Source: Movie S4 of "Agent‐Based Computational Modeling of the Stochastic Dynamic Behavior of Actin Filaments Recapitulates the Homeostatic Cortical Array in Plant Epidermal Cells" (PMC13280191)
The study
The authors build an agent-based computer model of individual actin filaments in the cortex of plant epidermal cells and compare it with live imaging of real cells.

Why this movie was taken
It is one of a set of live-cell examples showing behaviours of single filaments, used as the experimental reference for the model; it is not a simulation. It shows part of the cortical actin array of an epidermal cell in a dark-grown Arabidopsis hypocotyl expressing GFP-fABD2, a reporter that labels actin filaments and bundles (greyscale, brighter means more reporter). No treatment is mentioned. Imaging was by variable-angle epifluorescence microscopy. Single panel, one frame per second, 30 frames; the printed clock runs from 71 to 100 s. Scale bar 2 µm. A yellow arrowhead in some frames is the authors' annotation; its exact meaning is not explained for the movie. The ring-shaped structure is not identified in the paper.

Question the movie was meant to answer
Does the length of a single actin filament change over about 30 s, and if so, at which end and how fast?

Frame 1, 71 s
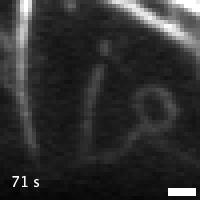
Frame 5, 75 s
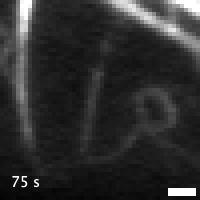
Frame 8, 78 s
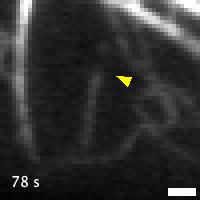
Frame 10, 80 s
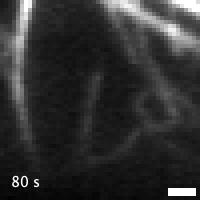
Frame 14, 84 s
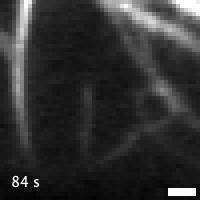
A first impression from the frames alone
The ring stays nearly fixed for 29 s, with a tight curvature that a free filament should not hold. Seen: a ring about 2.5-3 µm across keeps its position and dark centre throughout, while every thin strand around it bends or shifts. Early on it resembles a lasso with a tail; later it looks rounder and perhaps slightly smaller. Established: actin filaments are stiff on the micrometre scale, with a persistence length near 10 µm or more, so a closed loop this small costs considerable bending energy and should spring open unless held. Inference: cross-linkers, membrane attachment or an enclosed organelle, possibly a plastid, could hold it. Possible tightening would suggest contraction or a sliding loop, but it is near resolution.

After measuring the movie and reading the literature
Small actin ring stays closed as strand separates
In one plant skin cell, one closed-looking loop of actin about 2.5 micrometres across stays in nearly the same place for half a minute and still looks closed when the strand that resembled its tail moves away, but the movie cannot show what holds it or rule out overlapping strands.

Missing first: no organelle marker, depth series or earlier frames exist here, so what holds this ring is untested. Everything below concerns one ring in one cell.

Beside the shrinking filament lies an actin ring about 2.5 µm across. In 6 of 6 five-frame averages its wall is continuous, at least 13 grey levels above the dark centre. Single frames are less secure: on a fixed circle the weakest sector drops to 1-4 levels in frames 3, 8, 12 and 18. My detector finds the ring in 6 of 6 blocks, but scores mesh eyelets in two other movies still higher, so it does not prove a true loop.

"Nearly fixed" is only partly right. The left wall stays within 0.16 µm, the right moves 0.55 µm and the bottom 0.66 µm, more than the sampled field drift. The outline becomes rounder. Fitted radius shows no trend, but block lumen area falls from 1.33-1.46 to 1.17 µm2 and the coarse fit ends slightly smaller. Contraction is not shown and not excluded. From frame 7 a brighter strand arrives and takes over the upper-right side.

The most useful event is single. Early on, the ring looks like a lasso. In frames 27-28 the tail lies below it across a dark gap while the ring stays closed; by frames 29-30 the gap is weak. This argues against a noose still tied by that strand, but strands that merely overlapped would separate in the same way.

The bending argument is partly right: about 25-46 kT for one filament (established mechanics), so a free open filament should straighten. Yet an arch in Movie S2 reaches a radius of about 1.76 µm, so tight bends occur when ends are held. Outlasting the 15-20 s average filament lifetime is weak evidence.

I give 60% to a held closed loop and 30% to an eyelet of separate strands, as seen in 2 of 5 other live movies. An isolated round ring appears in 0 of 5. The size would suit a small plastid, and actin around chloroplasts is known, but no plastid is shown.

Figure 1D, opened whole and enlarged, shows the ring unmarked; the legend and section 2.1 do not mention it. The rest of the text was not fully read. The nearest paper opened describes circular actin bundles in Arabidopsis root hairs and root epidermis. What is left as new is one small ring in another cell type and its parting from a strand: modest.

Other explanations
1. Chance projection or eyelet of separate strands, about 30%. FOR: eyelets in 2 of 5 other movies, scoring above this ring on my detector; a crossing strand forms one side from about frame 9; weak sectors; two strands that merely overlapped at the bottom would also separate as seen. AGAINST: isolated round outline in frames 1-5, closure through strand arrival and tail separation. Not excluded without depth.

2. Lasso made by the tail filament, about 5%. FOR: look of frames 1-6. AGAINST: tail apart in frames 27-28 with the ring closed. But a loop that closed and then lost its tail would look the same at the end.

3. Organelle coated with actin, a subtype of the held loop; undecided. FOR: small epidermal chloroplasts have a long axis of 2.5-3 µm; lumen 33.5 versus 26.6-29.5 outside. AGAINST: those plants were green, this one is dark-grown; blur and haze also brighten a lumen; no marker.

4. Contraction: not shown, not excluded. Radius has no trend; block lumen area and the late coarse fit both fall slightly, near one pixel; rounding and wall replacement could give this. About 15%.

5. Drift, display or compression artefact, under 5%: field drift is below 0.1 µm in the sampled frames and no frames repeat; compression was not tested separately.

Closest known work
Nearest opened: PMC3953408 (passages). Circular F-actin bundles in Arabidopsis root hairs and root epidermis with a related reporter, persistent and dynamic, tracks for mitochondrial turnaround. Same: circular actin in living Arabidopsis epidermis. Left as new: only one roughly 2.5 µm ring in a dark-grown hypocotyl cell, and its separation from a strand.

PMC4853393 (passages): short actin filaments around chloroplasts; cites Kadota & Wada 1989 on circular F-actin on fern chloroplasts (title only, not opened). Differs: no plastid is shown here.

PMC8319318 (passages): anillin makes rings several micrometres wide, typically of 3-8 filaments, which constrict in vitro. Differs: in vitro, and no clear constriction here.

PMC10726010 (passages): used for epidermal chloroplast size only.

PMC13280191 (source, opened in part): shows the ring without comment in the parts read.

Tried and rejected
Contraction: no significant trend, but small falls in block lumen area and late coarse fit keep it open. Lasso: disfavoured by 1 tail-separation event. Drift: sampled every fifth frame, small. Ring detector: first run crashed, redone; it cannot tell a ring from an eyelet, and one S5 hit may be the drawn arrowhead. Left-bundle registration was not used because the bundle changes shape. Top-edge, strand and tail tracks in a check jump in some frames; their SDs and the vertical widths for frames 6-25 were not used. Wall brightness: 22-37 against 29 for the nearby single filament, so one filament and a thin bundle cannot be told apart. No tool calls remained for the recheck, so the lumen trend was not refitted without frame 8.

